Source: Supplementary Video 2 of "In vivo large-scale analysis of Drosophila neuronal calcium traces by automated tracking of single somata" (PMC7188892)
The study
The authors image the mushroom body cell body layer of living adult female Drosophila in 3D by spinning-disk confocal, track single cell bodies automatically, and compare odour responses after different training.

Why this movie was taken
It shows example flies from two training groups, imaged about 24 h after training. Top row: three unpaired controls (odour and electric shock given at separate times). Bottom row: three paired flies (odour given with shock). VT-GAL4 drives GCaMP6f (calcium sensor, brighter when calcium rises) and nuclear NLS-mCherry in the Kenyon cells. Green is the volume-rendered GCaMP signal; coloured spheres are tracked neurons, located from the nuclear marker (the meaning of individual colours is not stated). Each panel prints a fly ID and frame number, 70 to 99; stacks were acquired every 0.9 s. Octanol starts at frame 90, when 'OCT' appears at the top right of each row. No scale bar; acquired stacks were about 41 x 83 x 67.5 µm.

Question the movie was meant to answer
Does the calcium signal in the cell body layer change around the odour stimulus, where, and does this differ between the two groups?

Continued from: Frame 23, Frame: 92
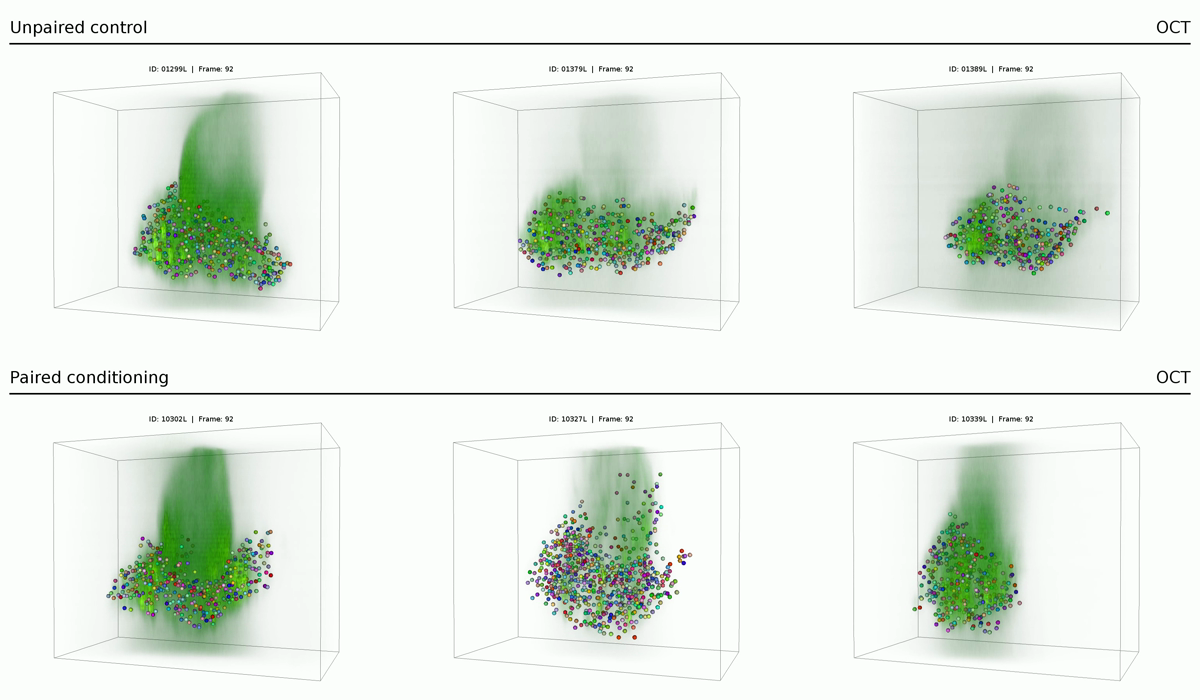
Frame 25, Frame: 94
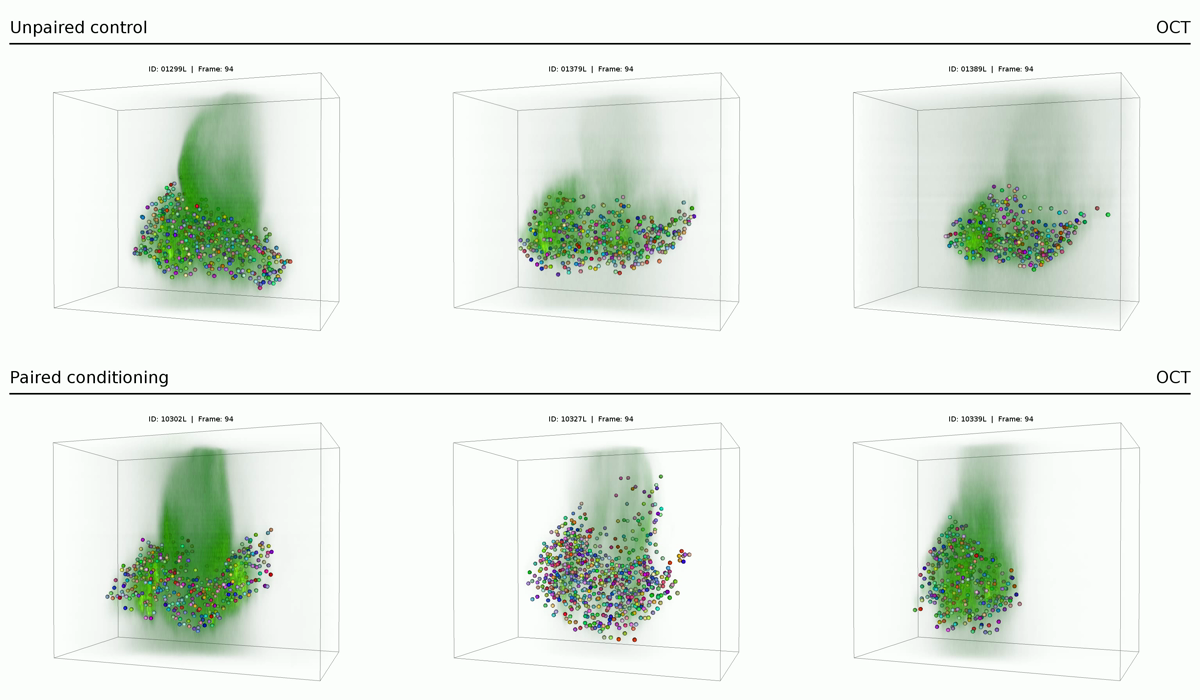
The Kenyon cells move from the onset response into a decaying phase, with octanol still marked as present 3.6 s after it began. Unpaired fly 01299L falls fastest: its bright flank streaks weaken over both stacks to a small remnant, and its column pales again inside. In paired 10327L the column streaks fade and the soma streaks of the previous stack have largely gone, except for a faint patch on one flank, so most of its soma response lasted about one stack. Both changes fit waning projection neuron drive, probably helped by APL inhibition. The soma streak in paired 10339L also weakens.

Elsewhere calcium persists. Both flank patches in paired 10302L hold or still gain while its column fades, the flank cluster in unpaired 01389L stays bright, and 01379L's patch dims only slightly. Since GCaMP6f can decay within about a second after brief bursts, these cells may still be spiking, but slow somatic clearance would look similar. Other recordings found responses that outlast the odour more often in Kenyon cell somata than in their dendrites [PMC5960692].

Both groups contain faster- and slower-decaying flies, so duration does not separate them.

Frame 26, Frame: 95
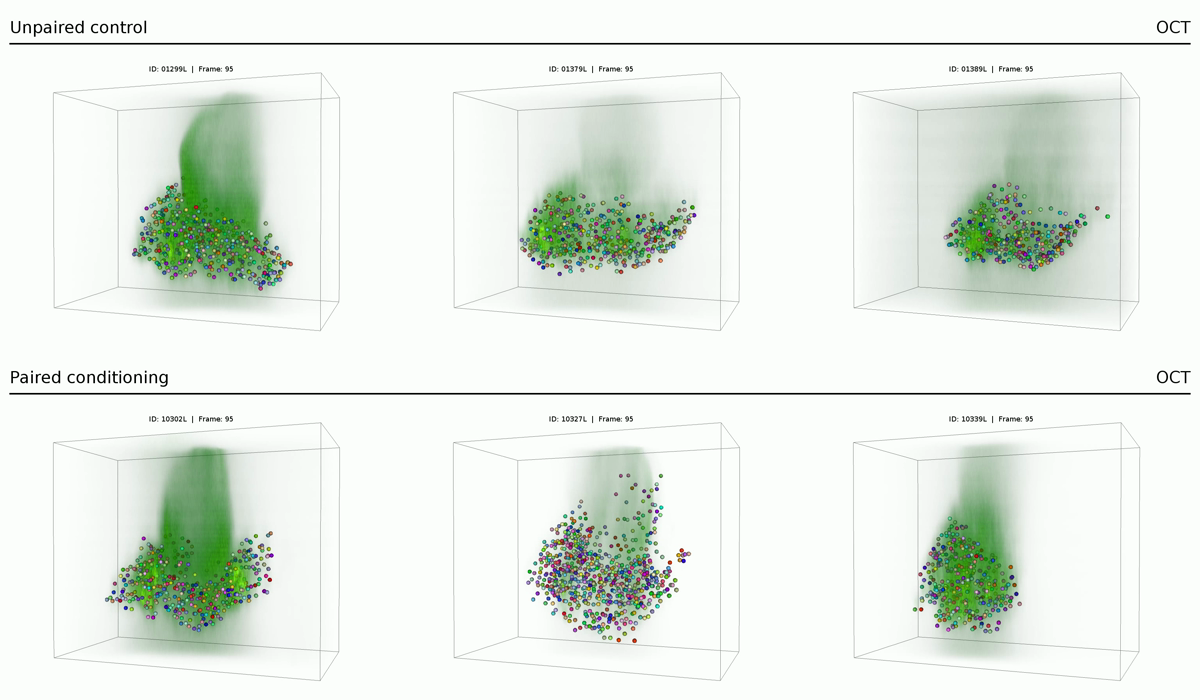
The Kenyon cell response keeps decaying 4.5 s after octanol onset. In paired fly 10302L, GCaMP drops most among the somata of the broader flank cluster, less in the patch on the opposite, narrower arm. The unequal fall suggests that some somata have stopped firing or slowed, leaving calcium to be pumped out, while others may still receive enough projection neuron input to spike. Movement contributes, though: the column and the haze below the layer dim in the same stack and the nuclei shift slightly as a block. A real difference between the two patches is therefore probable but not secure from this step alone. Different Kenyon cell types or peak calcium loads could also produce it.

In the unpaired group, the flank cluster in 01389L fades, whereas the patch in 01379L stays bright. Unpaired 01299L keeps only its small remnant, the streak in paired 10339L weakens further, and the column of 10327L nears its pre-odour level. Persistent and fading patches therefore occur in both groups, which again gives no training difference.

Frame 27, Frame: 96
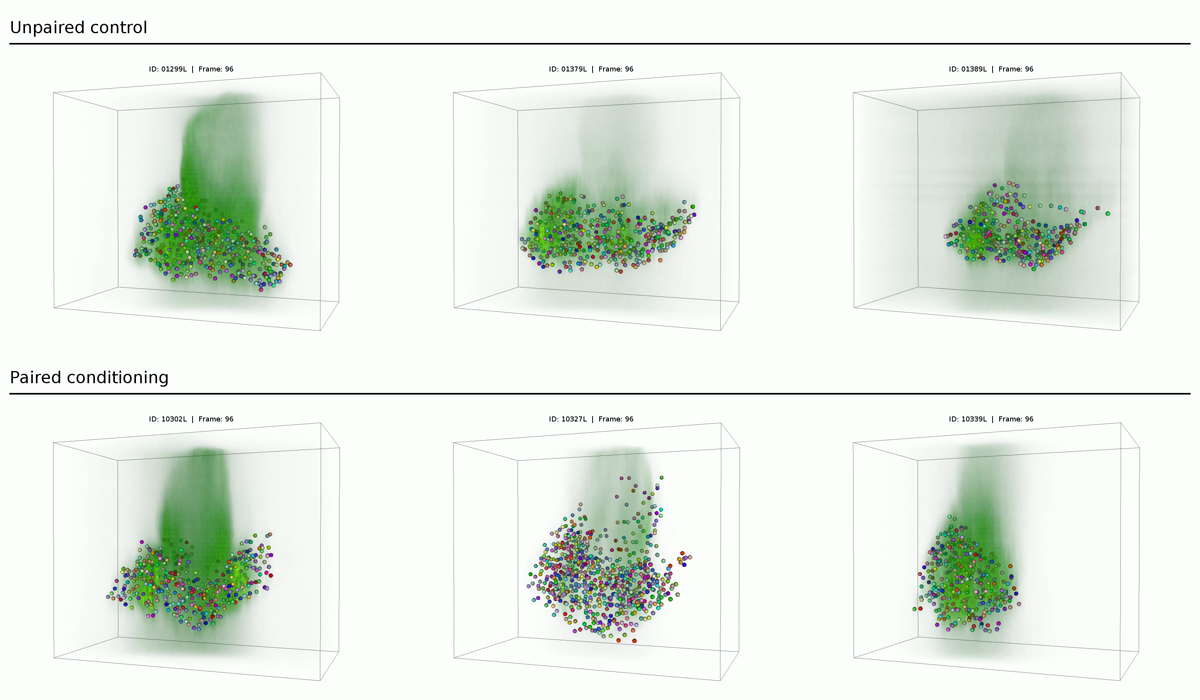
The marked octanol period has ended by this stack, about 5.4 s after onset, and most remaining Kenyon cell signals change little: the response has entered a slow tail. Unpaired fly 01299L loses its flank remnant and returns close to its pre-odour appearance. In unpaired 01389L the flank cluster also drops into its pre-odour range, but its nuclei shift at the same time, so part of that fall may be movement. GCaMP stays raised in the flank cluster of unpaired 01379L and in both flank patches of paired 10302L, with differences no larger than flicker.

A slow tail after a fast onset could come from lingering odour, weak adapted projection neuron drive, or calcium remaining in somata whose spiking has already stopped; at this sampling these cannot be told apart. Somatic calcium that outlasts an odour is known from other Kenyon cell recordings, where it carried odour identity [PMC5960692].

In paired 10327L some nuclei shift slightly without somatic brightening, suggesting small movement or tracking error, and 10339L's soma streak is almost gone. Lingering somatic signal in both groups still gives no visible training difference.

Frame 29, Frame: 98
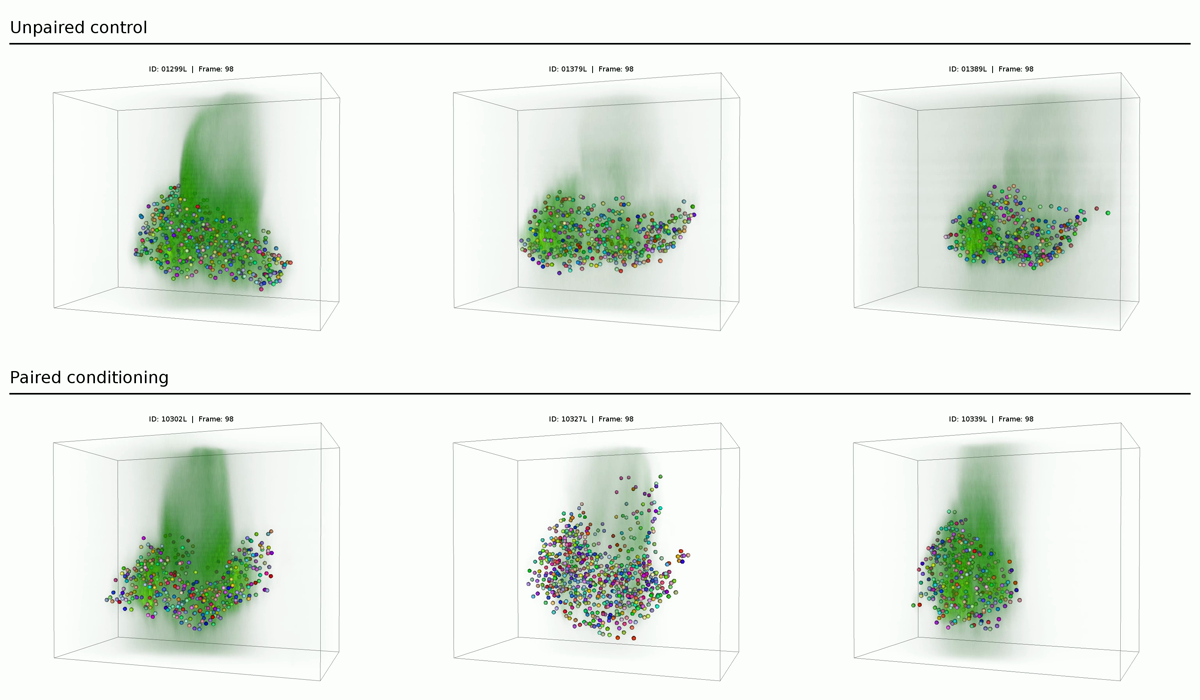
Kenyon cells continue to relax toward rest after the odour, and the two flank patches in paired fly 10302L now clearly part ways. GCaMP in the patch on the narrower arm falls over both stacks until only a modest excess over its pre-odour level is left. The broader flank cluster, which dropped first, loses much less and stays distinctly raised. The column and tracked nuclei change little, so a local loss of calcium is likelier than movement. Firing in the fading somata has probably stopped, letting pumps and exchangers clear the remaining calcium, while their counterparts may fire longer or clear more slowly.

Unpaired 01379L keeps its flank cluster, slightly dimmer. The cluster in 01389L goes up and down by amounts seen before odour, so a lasting response there is uncertain. Unpaired 01299L's somata stay near baseline. In paired 10339L the column brightens again without odour, another of its slow swings, and 10327L shows only flicker and small nuclear shifts. Decay still varies between flies, without a clear separation by training.

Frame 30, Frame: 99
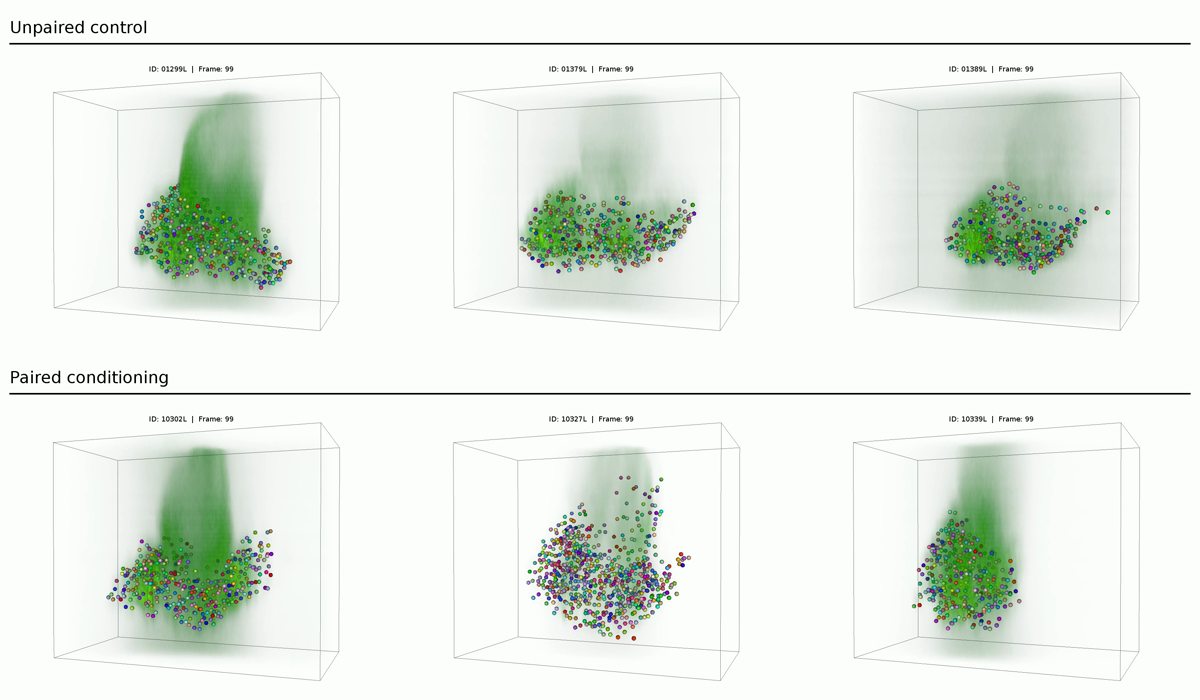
The Kenyon cells change little in this last 0.9 s, about 8 s after octanol onset, so the movie ends before every soma patch has returned to rest. GCaMP remains above its pre-odour level in the flank cluster of unpaired 01379L and in both flank patches of paired 10302L, more so in the broader one, through continued weak firing or slow somatic calcium clearance. In unpaired 01389L the cluster brightens, but so does a rim just outside its tracked nuclei, and the nuclei shift, so movement or focus explains it at least as well as calcium. Unpaired 01299L and paired 10327L sit near baseline, and 10339L's column is high within its usual swings.

Across the movie, calcium does change with octanol: it rises about one stack after onset, first in the column of three flies, then in restricted soma patches, and decays at different rates even within one fly. That fits sparse recruitment of Kenyon cells. Variation among three flies per group is too large to reveal a training effect by eye; testing that needs baseline-normalised traces from single somata in more flies.

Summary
Kenyon cells receive projection neuron input on dendrites in the calyx. Elsewhere, APL inhibition keeps their odour responses sparse [PMC7541083], and spiking raises GCaMP in their somata. From frame 70 to 89 (18 to 0.9 s before octanol), the tracked somata stayed near rest. The nucleus-poor column, probably calyx neuropil, swung slowly in unpaired 01299L and paired 10339L; in 01299L this was mainly tissue movement, because the nuclear marker swung with it. Octanol was marked from frame 90 to 95. At frame 91, 0.9 s after onset, GCaMP rose in the columns of 10302L, 01299L and 10327L and in soma patches of 10302L, 01299L and 10339L. At frame 92 these three columns eased while soma patches strengthened or first appeared in 01299L, 10302L, 10327L, 01379L and, weakly, 01389L. Through frame 95 (4.5 s) patches faded unevenly, probably as projection neuron drive adapted and calcium was cleared. The marker was gone by frame 96. At frame 99, about 8 s after onset, signal still lingered in 01379L and in both flanks of 10302L.

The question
The movie answers partly. Calcium does change around the odour: compare frame 89 (before) with 91 and 92 (rise), 95 (uneven persistence) and 99 (partial return). The rise is clearest in flank somata of 01299L, 01379L and 10302L. It is brief in 10327L somata (frame 92), limited to one streak in 10339L, and weak and late in 01389L. A column response beyond pre-odour swings is clear in 01299L, 10302L and 10327L, but not in 10339L. The group difference is not answered. Strong and weak responders, and brief and lingering signals, occur in both groups. With three flies each, uneven resting brightness and no baseline-normalised traces, the movie neither shows nor excludes a training effect.

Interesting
1. The column leads the somata. It peaked at frame 91 in 01299L, 10302L and 10327L, while their soma patches peaked at 92 or later. Dendritic input may be phasic while somatic calcium builds and clears slowly. Confidence is moderate: it repeats in three flies, but depths within a stack are imaged at different moments and the display is not linear. Faster imaging of calyx and somata together would test it.

2. Somatic signal outlasts the odour, and unevenly: in 10302L the narrower-arm patch fell steeply after frame 96 while the broader cluster lingered. Prolonged, odour-specific calcium is known in Kenyon cell somata [PMC5960692], so this could be a sensory trace, lingering odour or slow clearance. Confidence is moderate for the uneven decay, low for its cause. Voltage imaging with longer recording after odour offset would separate firing from clearance.

3. Responding somata in several flies cluster on the flanks. Each mushroom body is built from four neuroblasts [PMC7365662], so clones or subtypes might share tuning; uneven sensor expression could also produce this, and 10327L responded in the middle of its layer. Confidence is low. Clonal labels, several odours and ΔF/F normalised to each soma would test it.

